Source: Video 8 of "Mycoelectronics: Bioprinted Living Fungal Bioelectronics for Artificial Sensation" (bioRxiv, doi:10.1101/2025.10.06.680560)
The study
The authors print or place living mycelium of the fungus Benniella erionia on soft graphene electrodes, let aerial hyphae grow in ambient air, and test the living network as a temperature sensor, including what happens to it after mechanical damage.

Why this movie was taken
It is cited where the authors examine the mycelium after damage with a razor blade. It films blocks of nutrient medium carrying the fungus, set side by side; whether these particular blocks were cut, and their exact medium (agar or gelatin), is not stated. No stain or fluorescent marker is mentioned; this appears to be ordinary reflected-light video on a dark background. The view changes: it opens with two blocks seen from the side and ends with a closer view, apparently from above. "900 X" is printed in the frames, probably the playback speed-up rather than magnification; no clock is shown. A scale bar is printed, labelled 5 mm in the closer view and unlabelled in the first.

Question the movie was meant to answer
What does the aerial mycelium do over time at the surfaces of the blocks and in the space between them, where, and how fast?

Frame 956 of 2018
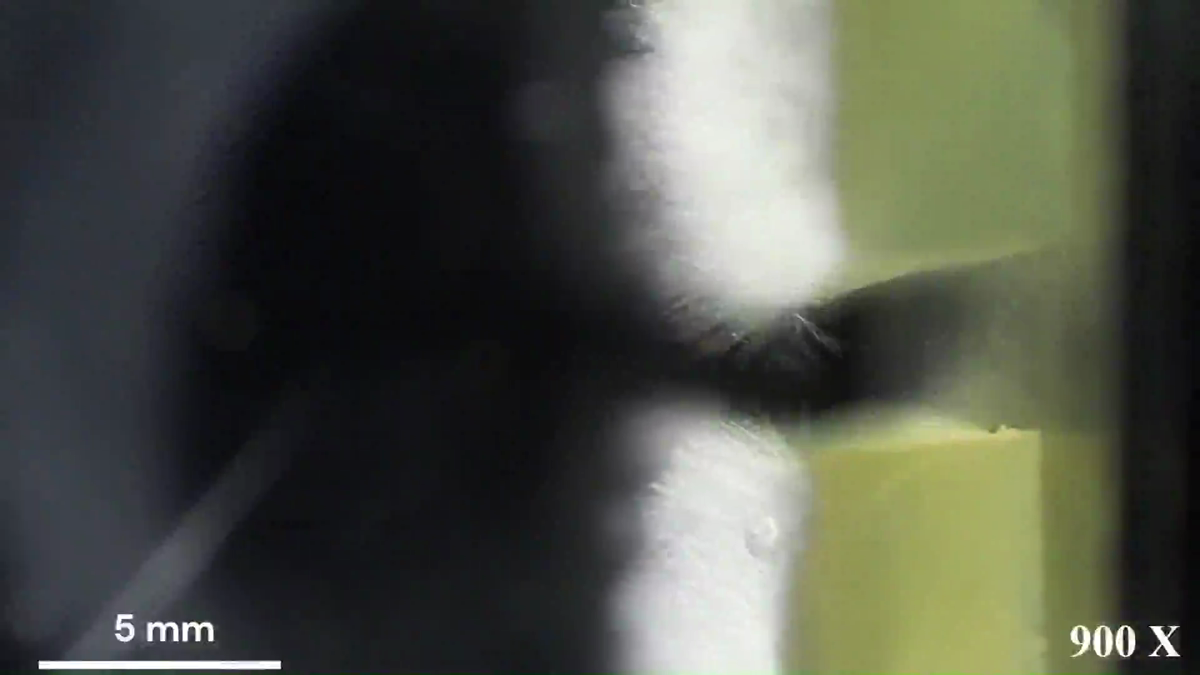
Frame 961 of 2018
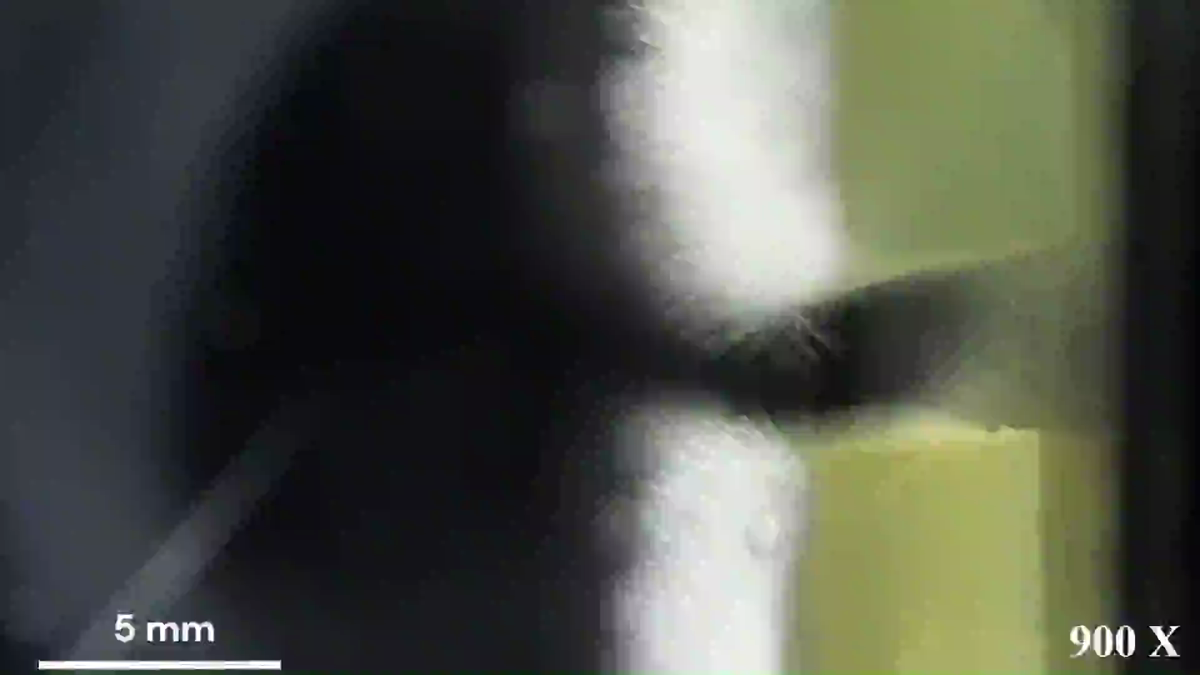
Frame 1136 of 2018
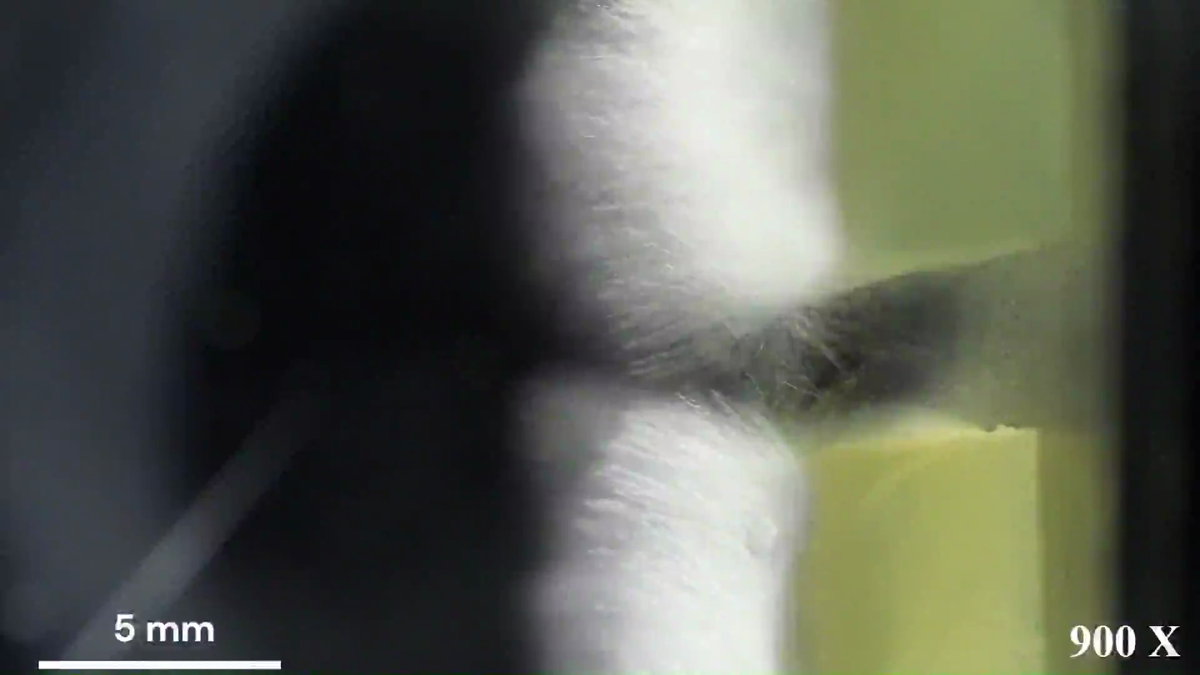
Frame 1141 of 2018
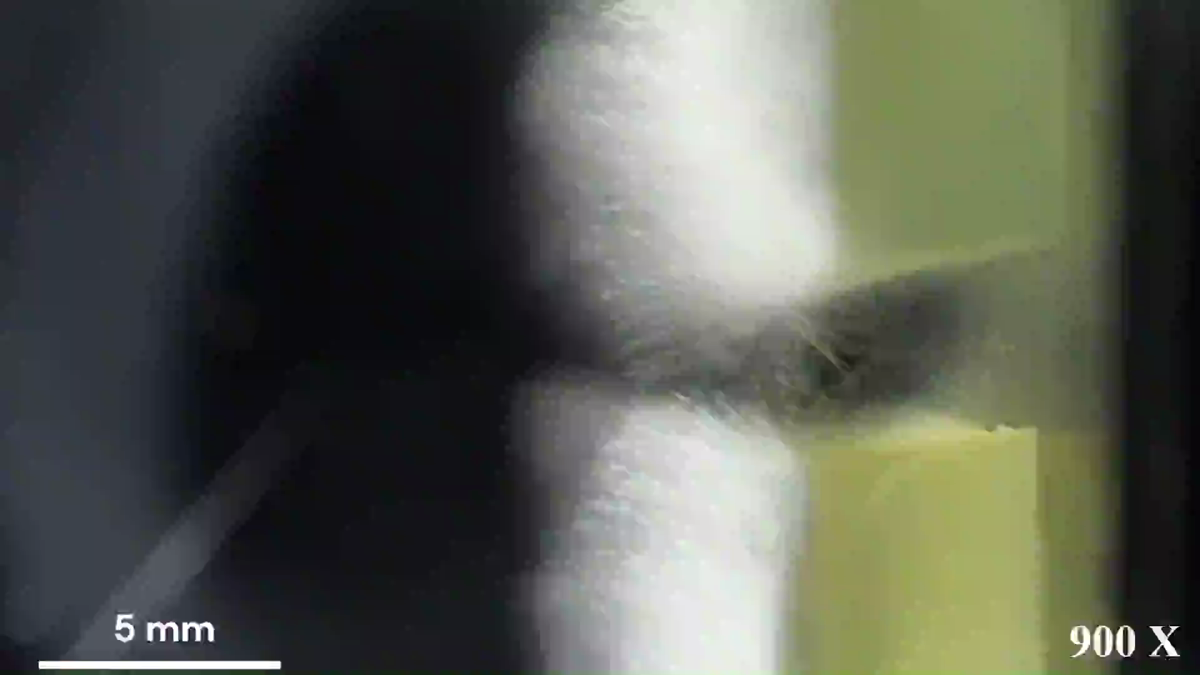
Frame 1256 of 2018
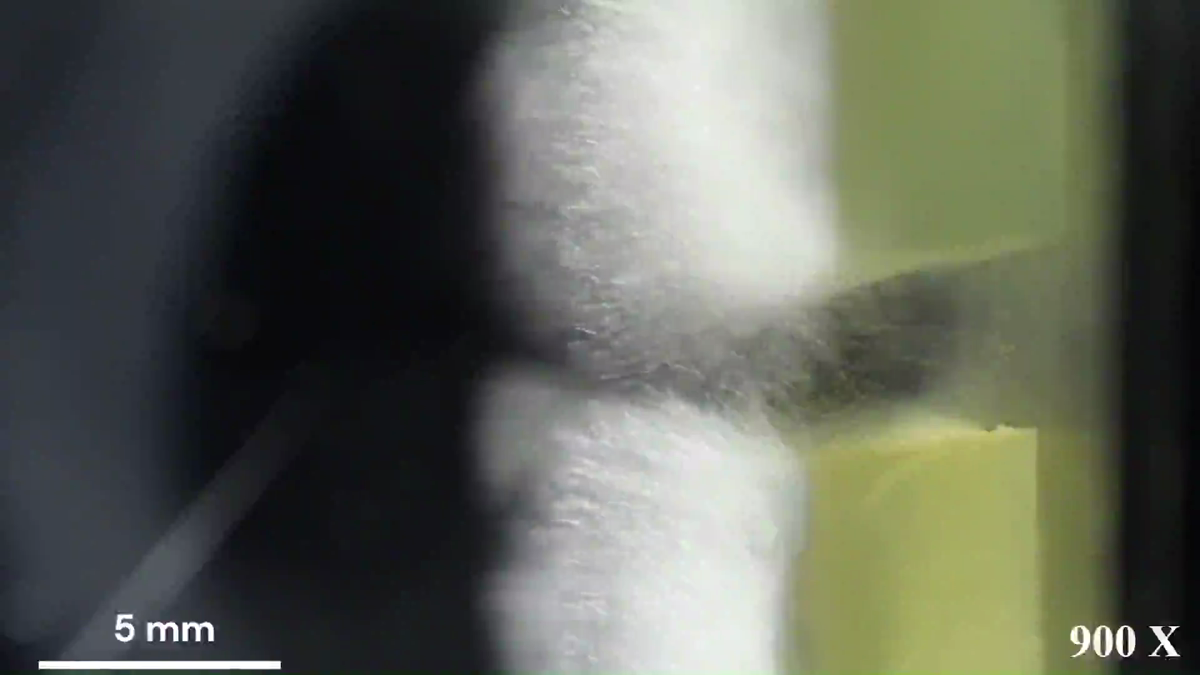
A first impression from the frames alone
A thin dark seam persists between two advancing networks that are already close enough to merge. Seen: the fringes come within a few tenths of a millimetre by frame 1136. A dark line still separates their outer fronts at frame 1256, about an hour later if 900 X and 30 frames per second hold, while both free fronts keep advancing at about 0.7-0.9 mm per hour. Deeper in the gap a mesh fills in over the same period. A similar dark notch remains between the halos of the first sequence at frames 550-621. Known: sporangiophores of the related fungus Phycomyces bend away from nearby objects (avoidance response), and many fungal hyphae show negative autotropism. Inference: aerial hyphae may turn outward or slow on nearing the other network, so approach would not lead simply to merging. That matters for any claim of self-healing across a cut. Ordinary geometry, with hyphae growing perpendicular to the two felts and leaving a shadowed valley, is the main rival.

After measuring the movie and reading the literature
Dark line between fungal networks is closing, not persisting
The dark line between two approaching fungal mats is the open end of a valley that fills outward over time, roughly as two spreading fuzzy edges would, so the movie does not show the threads avoiding one another, although a slight slowing cannot be ruled out.

Missing tests first: there is no inert, dead or lone block, and single hyphal tips cannot be followed in this compressed video. The cause is therefore inferred, from one pair of blocks in the close view and one wedge-shaped gap.

Two blocks capped with white Benniella erionia felt send aerial hyphae into the gap between them. The first reader saw a dark line that outlasted the near meeting of the fringes and suspected avoidance.

A dark notch is present at the end, but it is not a lasting seam. In 7 of 7 columns measured, dark width falls to zero without a plateau, broadly from inside outward, though the innermost column closes a little late. The notch tip moves outward 1.6 mm between frames 1089 and 1257 while the free fronts move 1.1-1.2 mm, and the notch becomes shallower. Filament texture rises about three- to fivefold where the line had been, far more than in open background. Deeper, behind the felts, the gap brightens but remains dim.

Is plain outgrowth enough? Spreading the early felt outline by the distance the free fronts travelled matches or underestimates closure in 15 of 24 comparisons, which are not independent. Growth with no sideways advance fails in 15 of 15 usable comparisons. So strong avoidance would have been seen. The evidence is not all one way: at the brightest threshold the notch lags equal spreading by 0.1-0.33 mm in 7 of 8 comparisons, and in the first view its open end is wider than predicted in 15 of 24 row comparisons, while the lower rows fill faster than predicted. Weak slowing, or simply less sideways than outward growth from rounded edges, fits this lag equally well.

The wedge-shaped gap bears on that choice. Up to 13 of 20 rows close, narrow ones first, and average closing speed is no lower below 0.5 mm separation than at 0.5-1 mm; in 5 of 9, 8 of 11 and 8 of 11 rows it is higher. Filaments from both sides appear to interleave.

Filaments at the lips point obliquely outward already at frame 1001, while the gap is open. Phycomyces avoidance acts within about 1 mm (PMC7878475), but in single sporangiophores.

The source paper plots and pictures bridging (Figs 2B, 2D, S19) and does not discuss a seam in the parts read. Overlap in one view does not prove touching or fusion. The persistent seam is not there; avoidance is not supported, though a weak form is not excluded.

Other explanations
1. Weak short-range slowing or turning (about 10%). For: the grey-70 lag and the first-view open-end lag; filaments at the lips point obliquely outward; Phycomyces sporangiophores bend from barriers within about 1 mm (PMC7878475). Against: obliquity already present at frame 1001 with the gap open; no average slowing below 0.5 mm in the V-gap. Growth perpendicular to rounded faces, with less sideways than outward advance, gives the same lag.
2. Strong avoidance that holds a seam open (about 2%). Against: 7 of 7 columns close; texture fills the seam.
3. Depth overlap in projection hides a real gap (about 15% as a contributor, not exclusive). For: blurred lower halo. Against: sharp filaments in the former seam. One camera view cannot settle it.
4. Exposure or splice artefact (about 2%): jumps of about 2 grey levels against tens of levels of smooth filling.
5. Attraction (about 3%): faster-than-predicted closure at grey 30 is also expected from overlapping blurred halos.

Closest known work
Nearest: the source preprint 10.1101/2025.10.06.680560 (passages and figures opened): same fungus and set-up, bridging and re-bridging reported. Left over: only the description that the valley fills outward as it closes, which is ordinary.
PMC7878475 (passages opened): Phycomyces sporangiophores bend from a barrier within about 1 mm; single reproductive stalks, and no turning tip is resolved here.
PMC13410294 (passages opened): invokes negative autotropism to align hyphae growing from one inoculum strip; not two aerial networks meeting.
PMC2728830 and PMC7035296: abstract openings only, not opened.

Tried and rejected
Earlier 'no sideways growth' predictions from frame 1037 at grey 50 and from 1037 or 1089 at grey 70 started from a notch capped at the search limit x=700; they are withdrawn and not counted. Widening the search to x=860 picks up dim pockets deep in the gap and makes the tip undefined at grey 70 and 90, so the tip results apply to the outer notch only. Outer versus gap-facing corners in the first view: mixed at grey 50, left block shorter on the gap side (41 v 57 px, frame 621), right block longer (87 v 54, frame 553); starting felts are unequal. Tip tracking: compression and 4-frame spacing prevent reliable angles. A lasting central seam in the V-gap: not found where fronts have met.

